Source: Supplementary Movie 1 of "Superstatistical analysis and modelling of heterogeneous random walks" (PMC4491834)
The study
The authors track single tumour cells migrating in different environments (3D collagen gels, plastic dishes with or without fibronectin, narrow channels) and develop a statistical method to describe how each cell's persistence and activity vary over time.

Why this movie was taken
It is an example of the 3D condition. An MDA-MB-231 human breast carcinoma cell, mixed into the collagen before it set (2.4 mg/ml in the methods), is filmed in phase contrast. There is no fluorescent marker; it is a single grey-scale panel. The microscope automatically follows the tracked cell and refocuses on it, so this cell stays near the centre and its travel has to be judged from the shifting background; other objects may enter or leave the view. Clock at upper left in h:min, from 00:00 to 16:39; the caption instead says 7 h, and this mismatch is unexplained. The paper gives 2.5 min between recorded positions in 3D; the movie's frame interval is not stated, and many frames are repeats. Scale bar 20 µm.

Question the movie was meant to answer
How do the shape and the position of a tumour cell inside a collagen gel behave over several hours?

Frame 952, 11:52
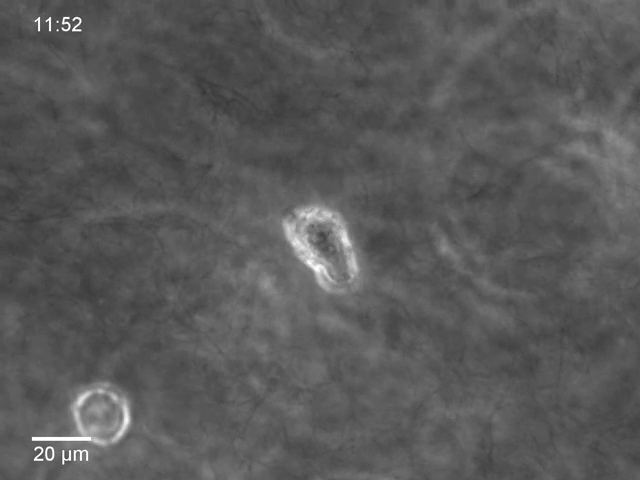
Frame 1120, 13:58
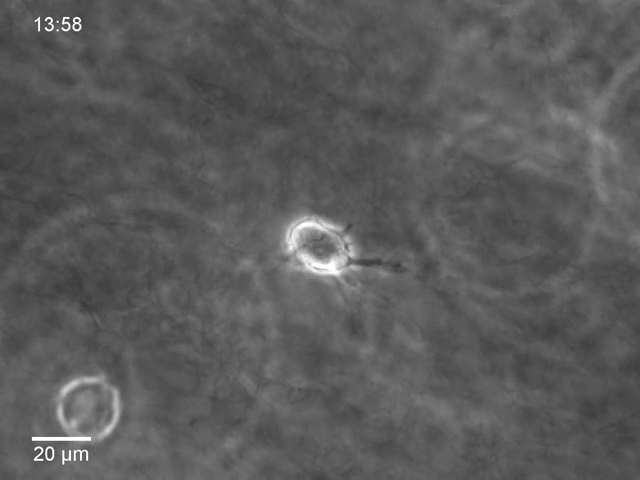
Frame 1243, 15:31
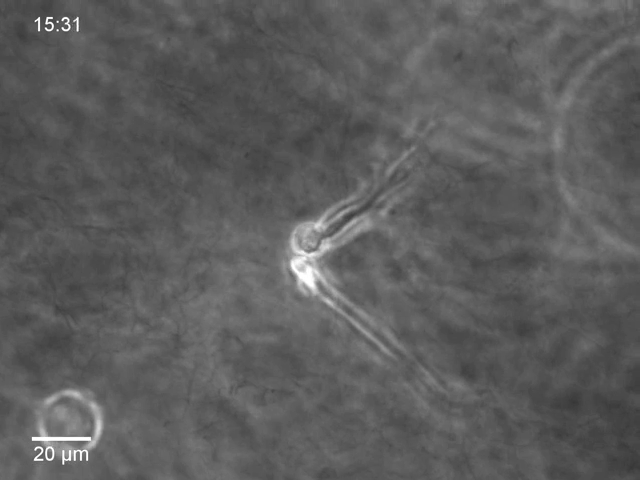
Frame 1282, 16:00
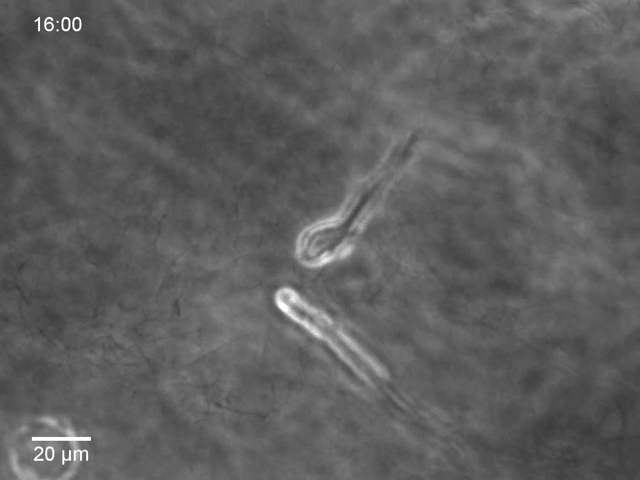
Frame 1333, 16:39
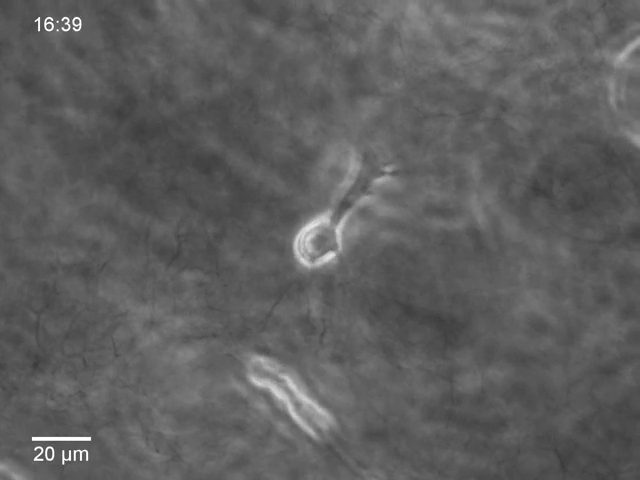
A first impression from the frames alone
One daughter's arm lies on the parent's first track, while its sister takes ground not seen visited. Seen in the frames: using the round neighbour as reference, I placed the parent's spindle (00:00-02:06) and the second daughter's arm (15:31) in one gel frame by eye. The daughter starts about where the parent's body was at 02:06. Its arm runs about 40° to the horizontal, against about 35-47° for the parent's first spindle, and the two lines differ sideways by roughly 5 µm. The parent left this line by 03:04 and was away from it for hours. The first daughter's arm points into a direction the parent never took. This corrects my summary, which said both daughters turned away from the parent's line: that holds only for the parent's last line. Inference: a channel or aligned collagen made about 13 h earlier (screen clock) may be reused by a daughter, as a matrix memory across division. Intrinsic fibre alignment or chance could do the same, and this is one case.

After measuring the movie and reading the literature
Daughter's arm is parallel, not a reused track
In one filmed division, one of two daughters of a tumour cell in collagen sent out an arm parallel to the line its parent held 13 hours earlier, but a few micrometres to the side and mostly beyond where the parent had been seen, so the movie does not show that an old track was reused.

This is one division in one movie, and the tests that the idea needs (collagen imaging, calibrated depth, more divisions) cannot be run here.

A tumour cell in collagen crawled, returned, rounded up and divided. The first reader saw one daughter's arm lie along the parent's earliest position and suggested matrix memory across division.

Because the microscope follows the cell, I rebuilt its travel from gel texture. Consecutive frames register well; most intermediate lags agree within 2 px, though some long ones fail. Early and late fibres match at 0-2 px in 9 of 9 fine-band comparisons, but with inverted contrast. Sideways position is therefore good to about 1 µm. The inversion sets in near 3.8-4 h; I infer that early and late images focus at different depths, by an unknown amount.

The geometry is partly right. One of two daughters has an arm at 43-45°, parallel to the parent's axis at 02:06 and 2.4-6.5 µm from its centre at matched positions. The sister entered ground not visited in the movie.

But most of the arm is not on the first track. The parent's front ended about 57 µm along the axis; the arm reaches about 100 µm. Between 0.29 and 0.56 of its first 24 µm, and none of the rest, falls in the 0-2.1 h footprint. The 13 h gap misleads too: the parent wandered off at 4-7 h, then covered part of the near line in 10 of 11 sampled times from 8.1 to 11.5 h. The 4-13 h footprint contains all of the first 24 µm, in the same focal plane as the daughters.

Chance is a serious rival. 17% of directions from the division site pass the same overlap test, and about five arms were tried by eye; two or three independent tries would succeed 31-43% of the time.

Against my reading: the angle agrees within about 2°, the parent's later axes were steeper than the arm, the near line was empty at 11.8-12.8 h, and gel texture is only weakly aligned and 5-30° off. So neither recent use nor fibre alignment is shown as the cause.

The source paper excludes dividing cells and mentions retracing only in 2D. The nearest paper opened shows cell-made microtracks shaping division in collagen. I found no report of a daughter reusing a parent's 3D track, and this movie does not supply one.

Verdict: a real parallel arm, over-read.

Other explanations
1. Reuse of a channel or aligned fibres made at 0-2 h. For: parallel within about 2°, 2.4-6.5 µm from the parent's centre at matched positions. Against: partial overlap of only the first 24 µm, arm continues about 40 µm past the parent's early tip, inferred depth difference, later parental visits. Not excluded. About 10%.
2. Reuse of matrix altered during the recent stay (8-11.5 h). For: same focal plane, full near-end coverage. Against: later parental axes were steeper by about 10-30°, and only the near third could be explained. About 10%.
3. Fibre alignment already in the gel guiding both cells. For: a weak common texture orientation in the same quadrant. Against: 13-38° and low coherence (0.07-0.20; the Movie 2 alignment control gave 0.35-0.79). About 12%.
4. xy registration artefact. Against: zero-shift peak in 9 of 9 fine-band pairs. About 3%.

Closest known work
Nearest opened: PMC4872764 (passages). HT1080 and MDA-MB-231 cells dividing in collagen mostly withdraw protrusions before mitosis, and cell-made microtracks shape the division mode and axis. Same: cell line, gel type, parental matrix shape affecting division. Different: in the passages read, no daughter arm compared with an old parental path. Left as new: only one parallel arm, without evidence of cause.
Not opened, abstract openings only: PMC8257581 (migration guided by long-lived spatial memory); PMC10431708 (fibroblast-deposited tracks steer cancer cells); PMC9110550 and PMC10729874 (collagen channels or microtracks made by the experimenter).
PMC4491834 (source, opened): retracing in 2D only.
Searches for daughters reusing a parental 3D track gave no match, but cover titles and abstracts only.

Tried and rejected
Long-lag positive correlation peaks about 15 px off zero first suggested a 5 µm registration error; the ring around a central trough, and the sharp zero-shift trough in the finest band, show these are sidelobes of a contrast-inverted match. The neighbour as sole reference was rejected (late centroids are contaminated by the scale bar). Automatic arm counting missed arms visible by eye, the studied arm included in most frames, so the arm count is by eye. Principal-axis fits fail when the cell is short or branched, or the mask partial. Depth could not be calibrated in µm. Occupancy masks include the phase halo and overstate the parent's width. The chance estimate treats arms as independent and uses one site.

